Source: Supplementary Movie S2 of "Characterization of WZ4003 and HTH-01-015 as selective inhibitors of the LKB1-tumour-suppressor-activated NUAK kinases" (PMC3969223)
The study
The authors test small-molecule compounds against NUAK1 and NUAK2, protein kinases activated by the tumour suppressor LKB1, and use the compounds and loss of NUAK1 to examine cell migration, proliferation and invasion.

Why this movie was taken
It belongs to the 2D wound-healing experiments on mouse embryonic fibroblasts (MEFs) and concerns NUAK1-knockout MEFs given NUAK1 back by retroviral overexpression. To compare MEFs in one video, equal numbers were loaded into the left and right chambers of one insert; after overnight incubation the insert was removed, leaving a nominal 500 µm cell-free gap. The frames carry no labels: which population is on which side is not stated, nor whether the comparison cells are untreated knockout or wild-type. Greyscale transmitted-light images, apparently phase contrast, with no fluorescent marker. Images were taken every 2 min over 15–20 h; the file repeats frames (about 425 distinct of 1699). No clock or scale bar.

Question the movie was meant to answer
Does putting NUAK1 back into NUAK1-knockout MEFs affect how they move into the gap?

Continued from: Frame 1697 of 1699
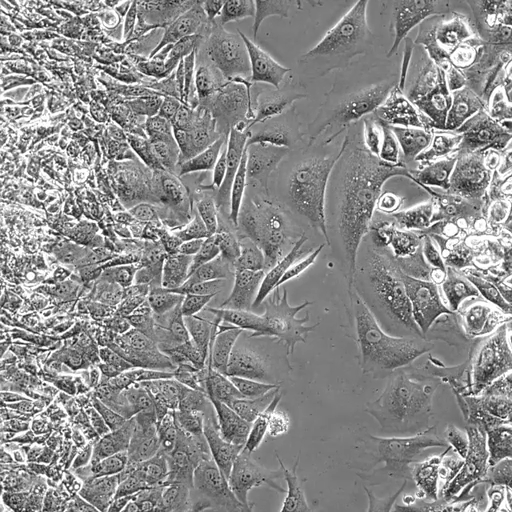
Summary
Fibroblasts released at a free edge cross it by coupling lamellipodial protrusion to adhesion, myosin-driven traction and rear release, with neighbours biasing them outward. Images three file frames apart are all different, so at one image per 2 min the movie most likely spans about 19 h, within the stated 15–20 h. The densely packed left population moved cell bodies within about the first hour and was a connected, advancing front by about 2 h. Followers stretched or squeezed into space at the edge, and one spindle-shaped leader broke away at about 9 h. About a dozen divisions at and behind this edge, from about 3.5 h, briefly paused individual cells; most daughters soon re-spread, though one division apparently lost a daughter, and one vacuolated leader collapsed, probably dying, at about 18 h. The right population had larger, flatter cells and many incompletely spread ones. It protruded often but translocated little: one first mover set out by about 2.5 h, with few others joining. By 13 h the left edge had moved about four times as far as the right (roughly 280 against 70 µm, if the gap began at 500 µm). At the end the gap was nearly bridged from mid-edge upward; below, the left had crossed about three-fifths of it, the right about one-fifth, and one-fifth stayed open.

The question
This movie answers the question only partly. It clearly shows that the two populations invade differently: the left front leads by frame 189, is well ahead at frames 369 and 689, and keeps its lead at frames 1193 and 1697. If the sides differ only in NUAK1, restoring it changes invasion. The movie cannot say in which direction, because neither side is labelled, and inferring genotype from speed would be circular. The companion Movie S1, whose title says NUAK1+/+ MEFs migrate faster than knockouts, does not rescue this: it is also unlabelled, and its faster side scatters as small, spiky single cells unlike either side here. Frame 1 also shows unequal packing and spreading, and one field gives no replication. Crowding, recovery from plating, division or retroviral handling could all contribute. Labelled, density-matched repeats with empty-vector and kinase-dead controls are needed.

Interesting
First, right-edge cells repeatedly extend lamellae without moving their nuclei, yet the first mover keeps pace with many left edge nuclei for hours. Weak traction or unstable polarity could explain this. I am confident of the pattern, not the cause. Traction-force microscopy with paxillin and phospho-MYPT1 imaging, at matched density, would test it.

Second, the right cells are larger, and the divisions I could follow were all in the left population. Senescence, polyploidy or simply more room to spread could explain this. Other work pulls both ways: constitutive NUAK1 induces senescence and aneuploidy in human fibroblasts [PMC2919246], whereas NUAK inhibitors reduce the cells in S-phase and mitosis [PMC4109838]. Confidence is moderate for size and low for division, since bright crowding hides right-side mitoses. EdU, DNA content and senescence markers would separate these.

Third, the detached leader wandered, rejoined the left sheet at about 15.5 h and then pointed back into the gap. Contact may restore outward polarity. The event is clear, but it is a single cell, so chance is possible. Tracking many isolated cells, with and without N-cadherin blockade, would test this.

